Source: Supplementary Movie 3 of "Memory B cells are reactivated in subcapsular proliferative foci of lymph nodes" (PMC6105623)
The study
The authors use intravital two-photon microscopy in anaesthetised mice to ask where memory B cells (MBCs) sit in lymph nodes and how they behave before and after antigen is met again. B cells specific for hen egg lysozyme (SWHEL) and OT2 T cells are transferred into recipient mice, which are immunised with HEL-OVA; donor B cells persisting more than 28 days later are treated as MBCs.

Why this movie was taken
It is a close-up of resting MBCs, with no second immunisation, in a follicle of the inguinal lymph node 54 days after immunisation. Red: MBCs (tdTomato, according to the text for these imaging experiments). Magenta: CD169+ subcapsular sinus macrophages, labelled by injected fluorescent anti-CD169. White (COLOC): computed overlap of the red and magenta signals. Single panel, maximum intensity projection of 87 × 72 × 33 µm. Frames are 30 s apart; the printed clock (mm:ss) runs from 00:00 to 28:30. Scale bar 5 µm.

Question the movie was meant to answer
How do memory B cells move and behave relative to CD169+ macrophages over time?

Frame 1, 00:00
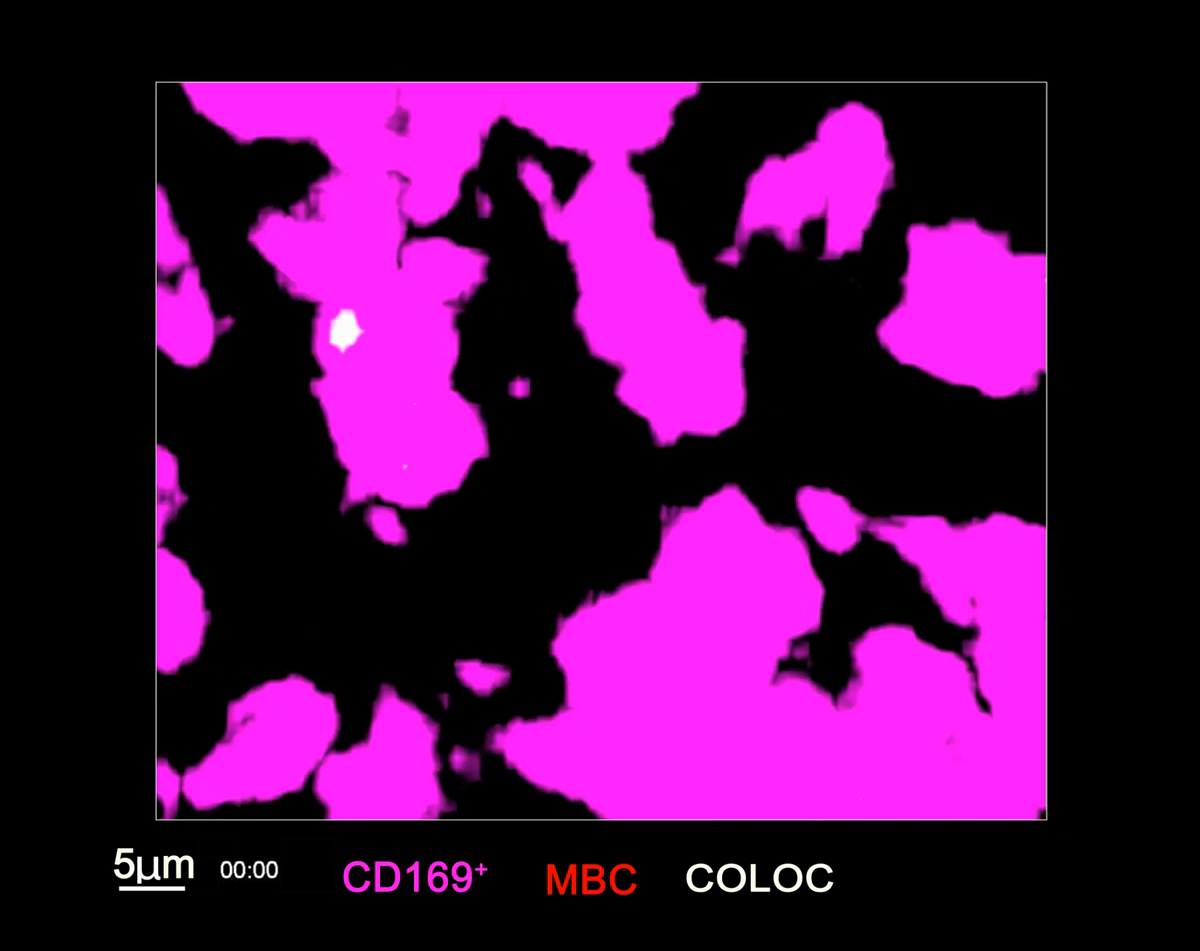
The floor of the lymph node's subcapsular sinus carries CD169+ macrophages, which sit between incoming lymph and the B cell follicle beneath. In other work these cells catch particles, immune complexes and microbes from lymph, degrade them poorly, and pass them along their surfaces and processes to follicular B cells. A memory B cell (MBC) patrolling here would be among the first to meet returning antigen. This mouse was immunised 54 days ago and not rechallenged, so the movie asks whether resting MBCs already visit these macrophages, and whether they pause, crawl along them or pass by.

At the start, the macrophages form a discontinuous layer: large, lobed bodies, some merged in projection, with small isolated pieces that are probably processes or membrane fragments. The unlabelled gaps between them are not empty; they probably hold unlabelled lymphocytes and stroma. No separate tdTomato+ MBC is visible. The only substantial MBC–macrophage overlap is a patch about 3 µm across on one elongated macrophage. That is smaller than a whole lymphocyte, so it could be the edge or protrusion of an MBC touching the macrophage, or tdTomato+ material the macrophage has taken up. Whether it moves or grows should help separate these.

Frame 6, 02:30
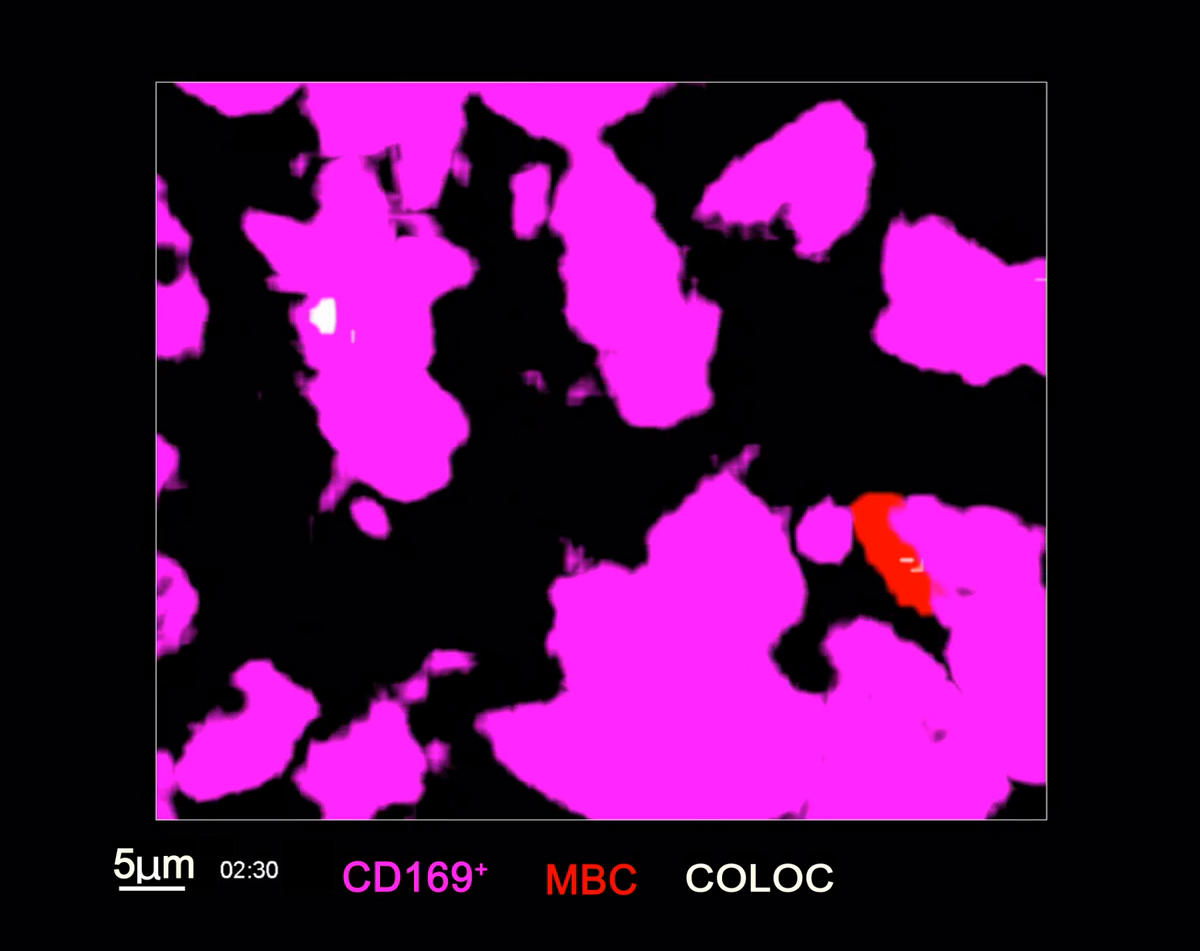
A resting MBC has come into view and is crawling along the macrophages, so patrol of this layer occurs here without renewed antigen. It first shows at 01:00 as a small tdTomato+ spot against a macrophage, either rising from deeper in the follicle or emerging from behind the CD169+ cell. By 01:30 one end overlaps the macrophage across the gap. Within 30 s that overlap is gone, and the MBC stretches along the opposite macrophage to more than 10 µm long by 02:30, with only slivers of overlap left. It has advanced roughly 5 µm in the last minute, typical of follicular B cells elsewhere, probably by actin-driven amoeboid crawling. The contacts look brief and sliding, with no sign of arrest. Its upper end now lies between the macrophage and a small CD169+ piece, hiding or displacing the bridge that joined them.

The older overlap patch has neither grown nor left its macrophage, which favours engulfed or attached material over a crawling MBC.

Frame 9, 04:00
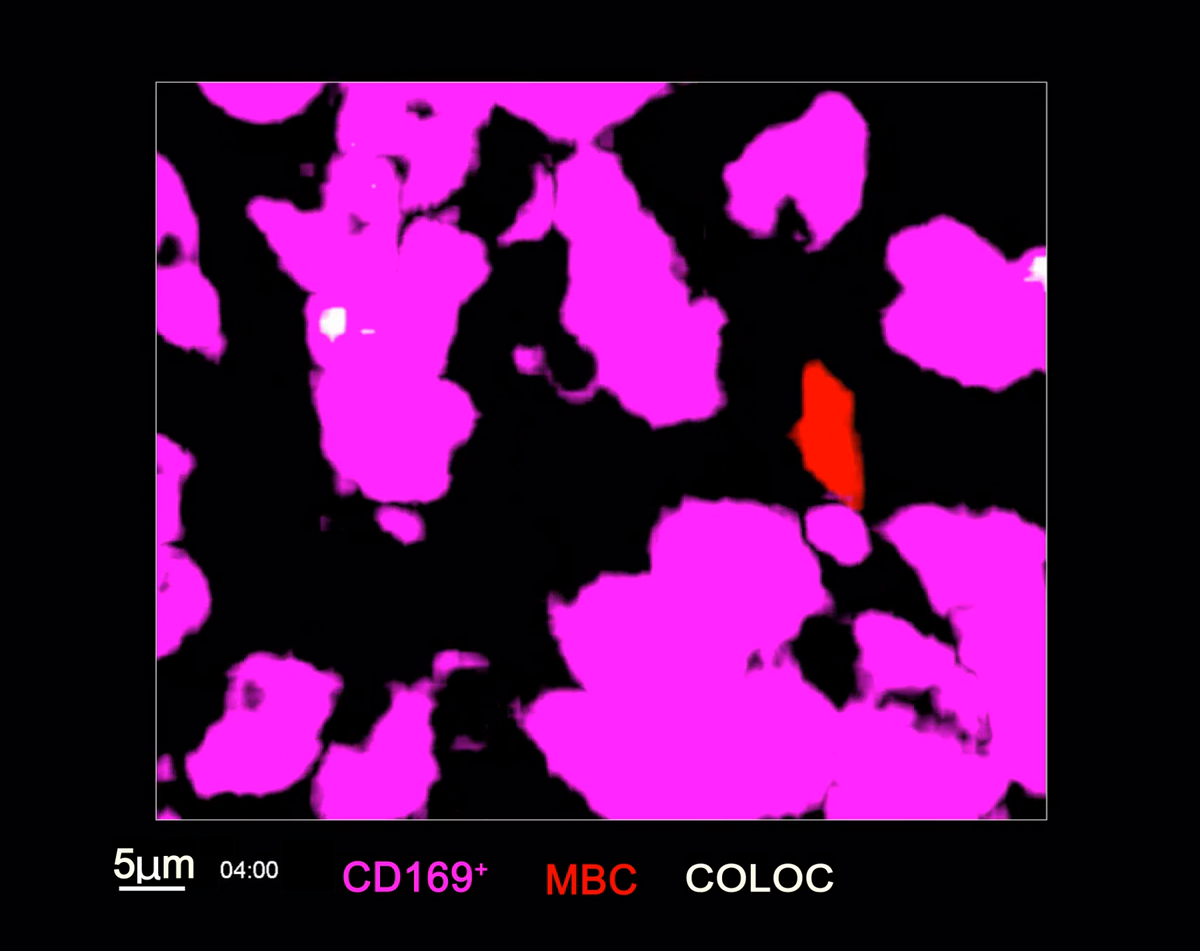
The MBC leaves the macrophage it was crawling along and squeezes out through the narrow passage beside the small CD169+ piece, so this visit ends without arrest. At 03:00 a broad front emerges while a thin rear trails along the macrophage. By 03:30 the front swings sideways over the small piece, and by 04:00 the cell has straightened and turned into the space between macrophages, with only its rear tip near that piece. Its body moved about 10 µm in 90 s, with a front that keeps reorienting, which suggests search rather than a fixed course. Probably actin-driven protrusion leads and myosin contraction pulls up the rear. Overlap shrinks to a speck and then vanishes, though close apposition need not produce any.

The passage stays open behind it, so the earlier bridge was probably displaced rather than just hidden, unless it is too thin to detect.

An overlap patch on a macrophage at the field's edge, glimpsed at the same place at 00:30–01:00, returns from 03:30. Flickering in one spot favours tdTomato+ material or background signal in that macrophage over another MBC arriving.

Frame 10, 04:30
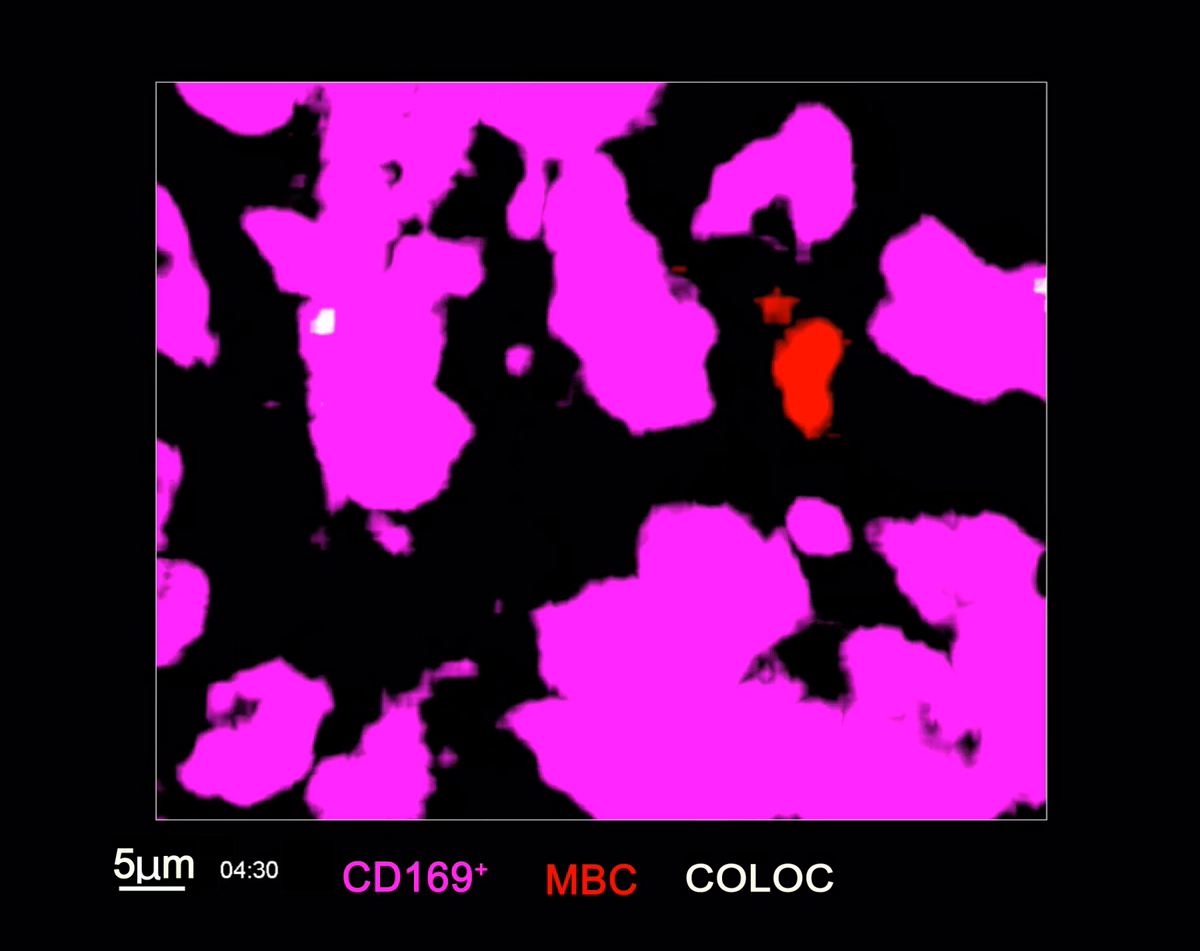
The MBC lets go of the small CD169+ piece and moves into the unlabelled space between macrophages, so its last visible contact with this group ends without tethering. Its rear pulls clear by about 5 µm, while the CD169+ piece stays beside its large neighbour and is not dragged along. The front advances less than the rear, so the body shortens and thickens. It now has a broad front, a slight waist and a tapered rear, which suggests that myosin contraction is pulling the rear in, although neither actin nor myosin is labelled.

A separate tdTomato+ spot about 3 µm across appears just ahead. It is probably the tip of a new protrusion joined to the body by a neck too thin or dim to detect; the tip of another MBC rising from deeper is also possible. If it is a protrusion, the cell is steering toward the gap between the macrophages ahead, but it overlaps none of them yet.

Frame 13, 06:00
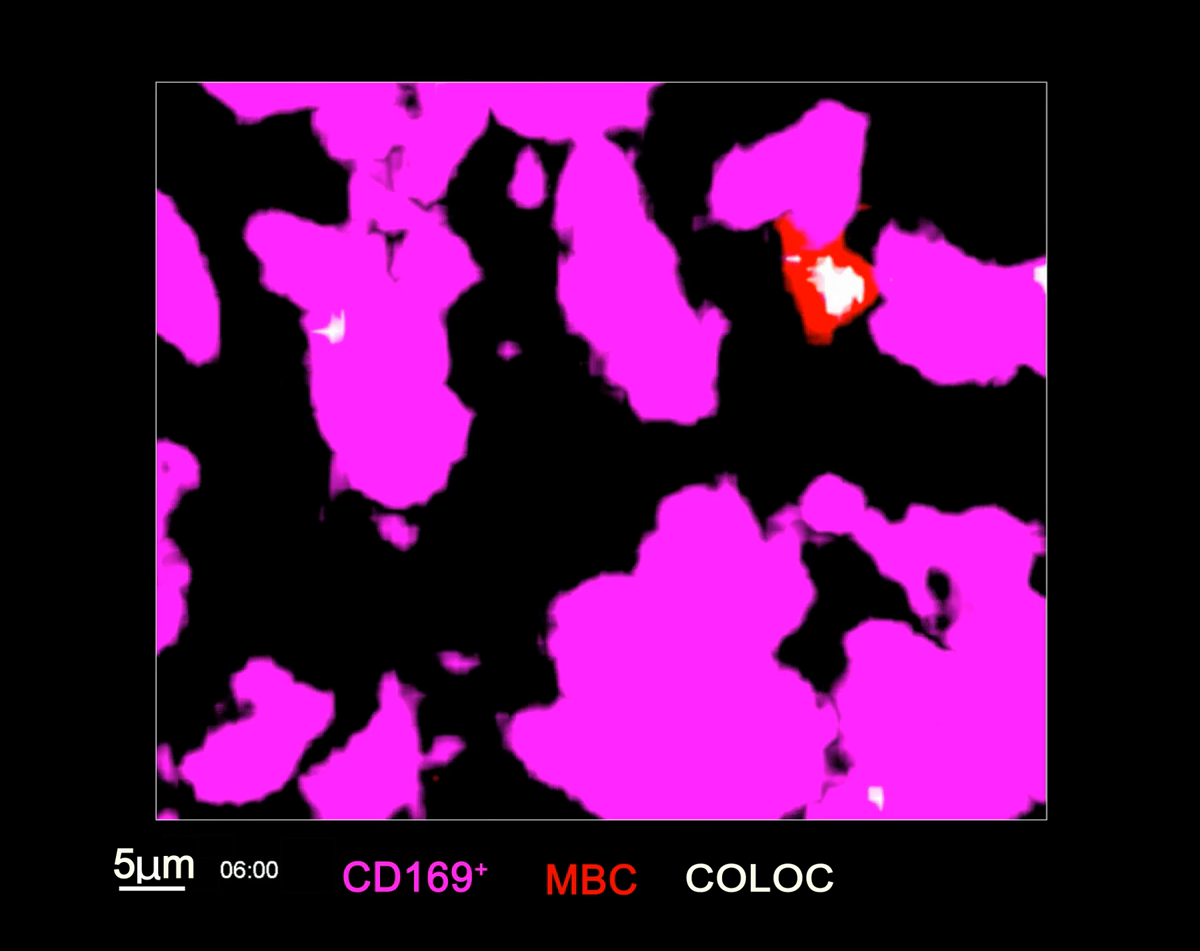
The MBC reaches a new pair of macrophages and now lingers, its closest engagement so far. By 05:00 the body has moved about 4 µm and put out two prongs. One lies close to where the separate spot was, supporting the view that it was this cell's protrusion; that side arm is gone by 05:30, while the front facing the macrophage ahead persists. The MBC then wedges between this macrophage and its neighbour, and its body advances only about 2 µm per 30 s. By 06:00 its front straddles the macrophage's lower lobe and its tail has shortened.

MBC–macrophage overlap grows from a speck to about 4 × 3 µm in one minute. Because it lies within the MBC body, the macrophage probably has a process above or below it, though the MBC could be picking up CD169+ membrane, as lymphocytes do elsewhere (PMC3365896; PMC9072412). Such contact could let its B cell receptors sample held antigen, but neither is visualised. If the patch leaves with the MBC, transfer becomes more likely.

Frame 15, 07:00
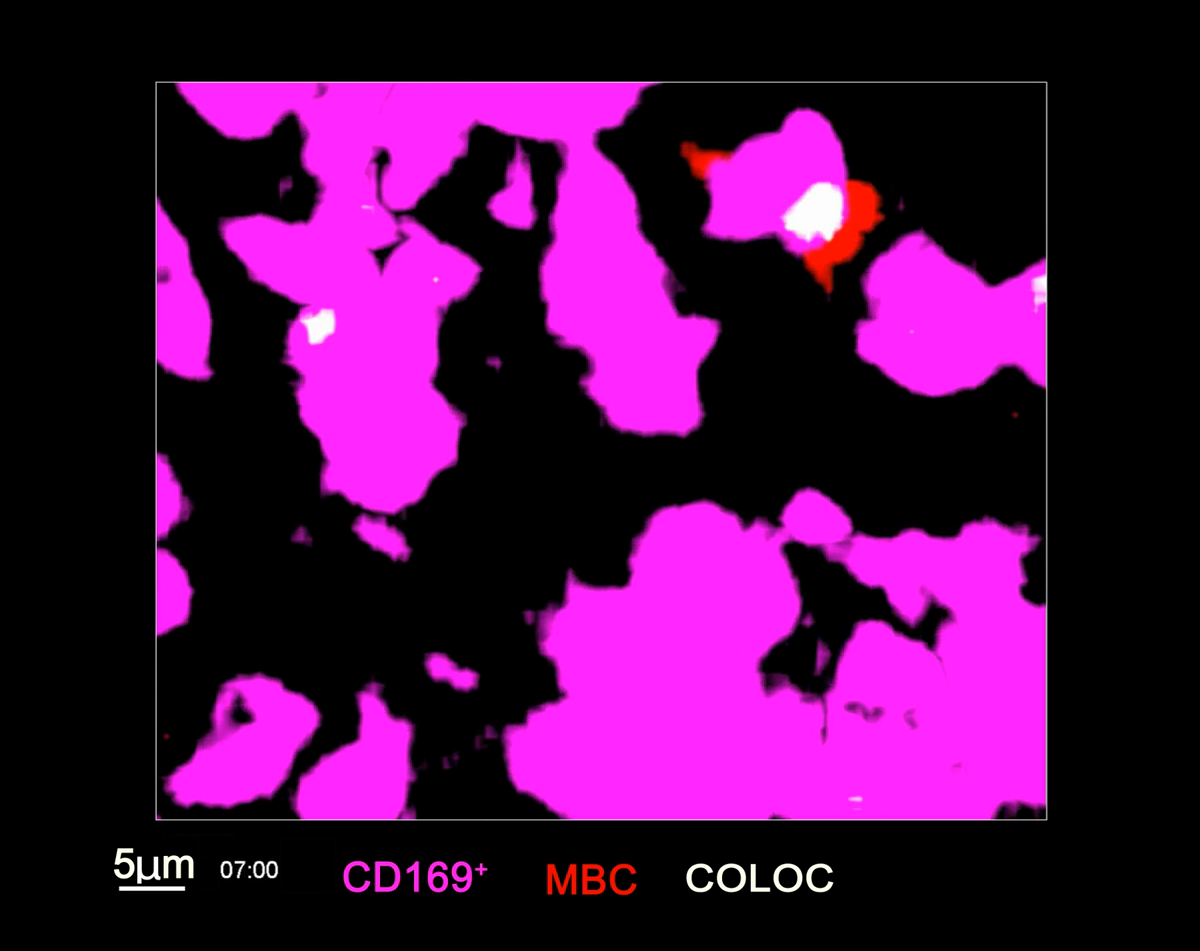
The MBC climbs onto the macrophage and wraps around its lower lobe, deepening its engagement instead of sliding past. By 06:30 its body has moved from the gap onto the lobe's flank, leaving a narrow-necked tail behind. By 07:00 most of that tail has been drawn in, probably by myosin contraction, and the overlap is a compact patch 4–5 µm across within the macrophage's outline. Overlap of this size for at least a minute fits broad, close apposition, although blur in depth means that membrane contact itself is not resolved.

The patch moved with the MBC, but toward the macrophage, so membrane transfer is not yet distinguishable from a retracting macrophage process.

A tdTomato+ tip appears on the macrophage's far side at 06:30 and persists. It could be a protrusion of this MBC passing above or below the macrophage, a total span near 15 µm, or a second MBC arriving. No overlap is marked between the two, so any connecting part would have to run clear of the macrophage in depth. The long-standing patch on the elongated macrophage stays put, unlike this mobile contact.

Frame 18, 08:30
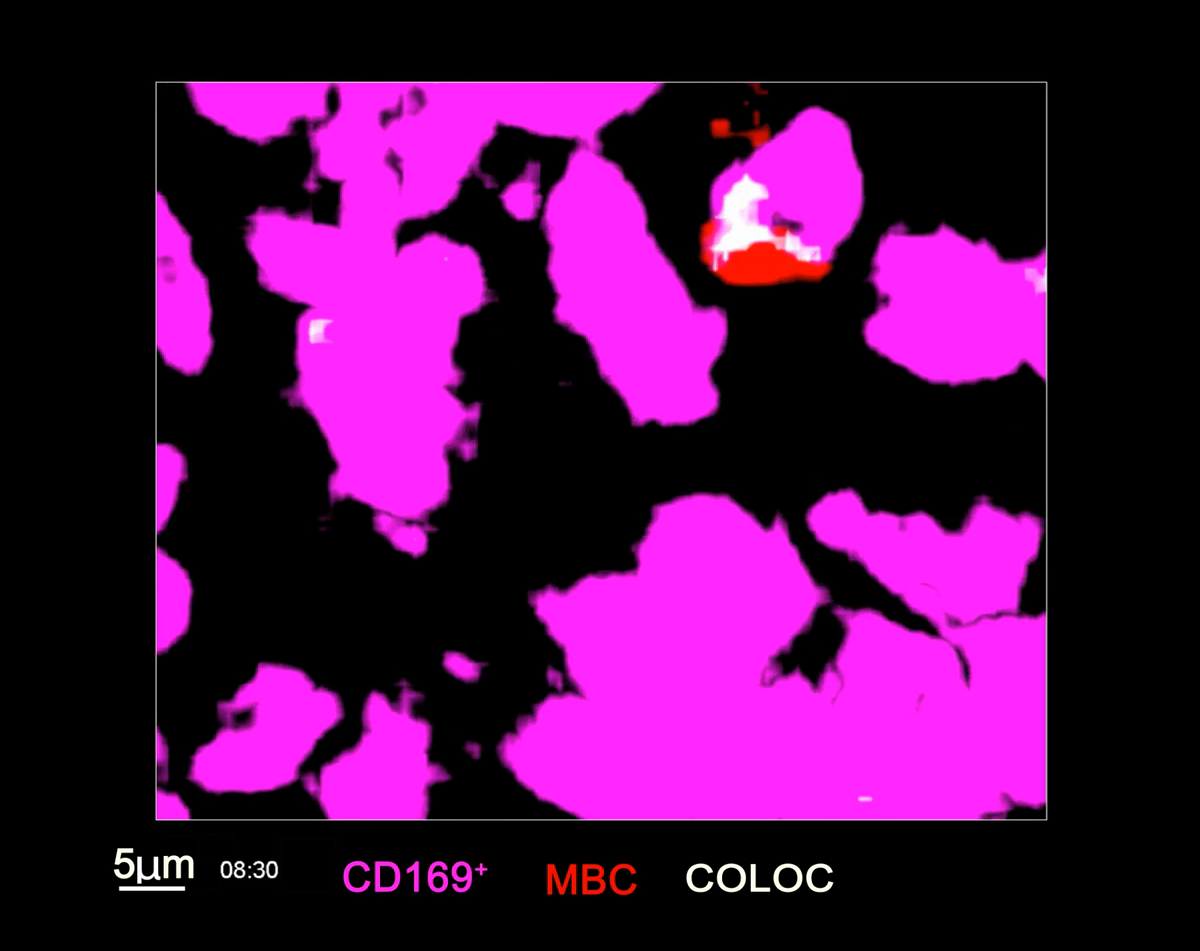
The MBC stays with this macrophage and crawls around it, so the visit becomes a prolonged, mobile contact, with visible overlap now lasting about three minutes. From 07:30 it spreads along the macrophage's underside. By 08:30 it is a cup about 10 µm wide that has shifted roughly 6 µm toward the opposite flank. That is slower than its earlier travel between macrophages, as expected if adhesion holds the cell close while actin-driven protrusion still moves it, though neither is labelled.

The overlap travels with the MBC, which points to a moving contact zone. A separate overlap patch appears higher on the macrophage at 08:00, and by 08:30 overlap runs continuously up that flank, probably as a protrusion scans the surface. This would let B cell receptors survey more of any displayed antigen.

The far-side tip vanished by 07:30. New tdTomato+ fragments beyond the macrophage at 08:30 could be a thin extension of this cell or a second MBC.

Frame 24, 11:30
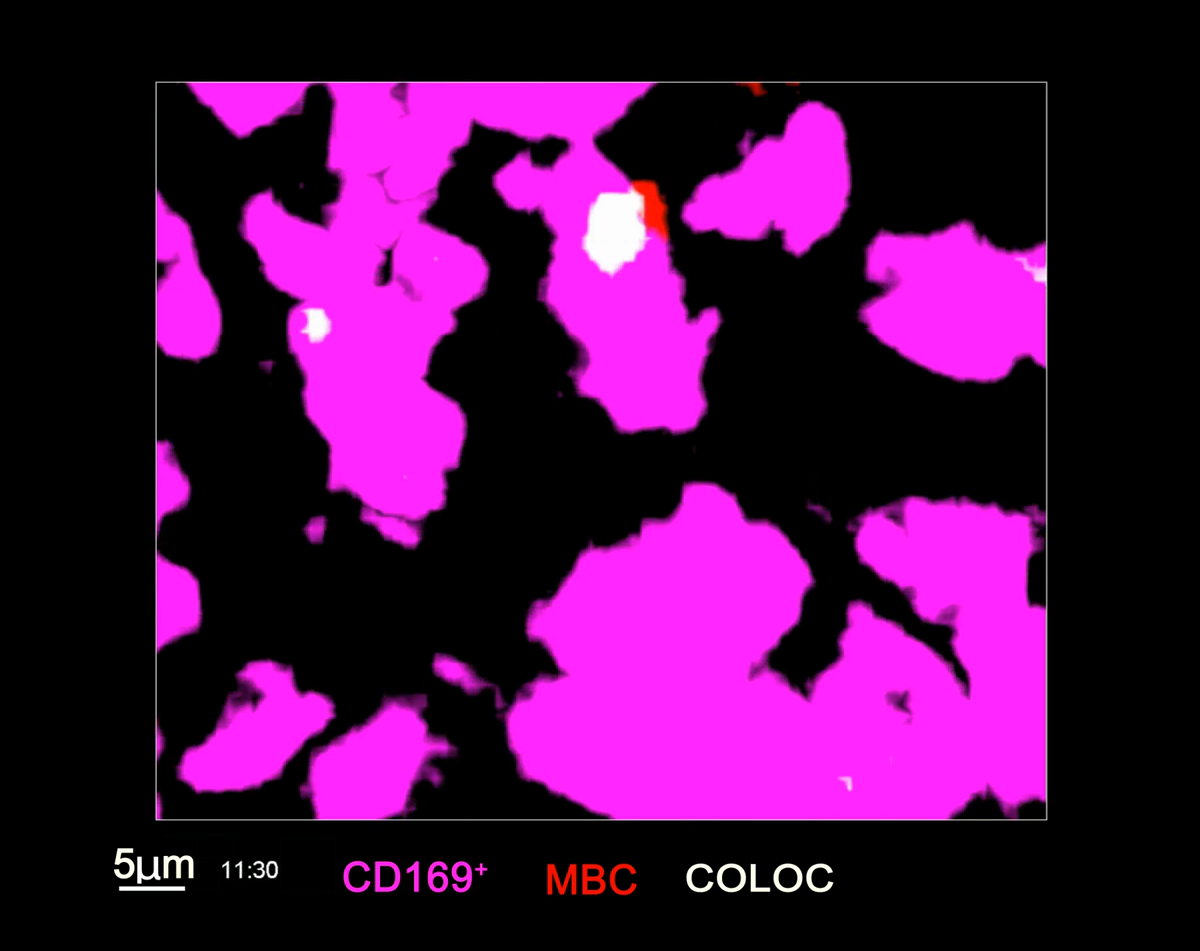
The MBC hands itself from one macrophage to the next, so its patrol links neighbouring cells without a gap. By 09:00 it reaches sideways from the first macrophage, by 09:30 its overlap spans both, and by 10:30 its whole body lies over the neighbour, about 12 µm away in two minutes. The first macrophage extends a narrow process toward the departing MBC around 10:00, perhaps pulled out by adhesion or protruding on its own. Contact there lasted roughly four to five minutes.

The MBC then slows and rounds to about 7 µm. Its overlap is nearly cell-sized, so it probably sits above or below the macrophage, or is tightly enfolded; engulfment is unlikely because its edge re-emerges beside the gap by 11:30. That edge carries no detectable CD169 signal, giving no support for membrane transfer.

The tdTomato+ fragments beyond the first macrophage were probably a second MBC: a separate body enters at the field edge by 10:30 and mostly withdraws by 11:30.

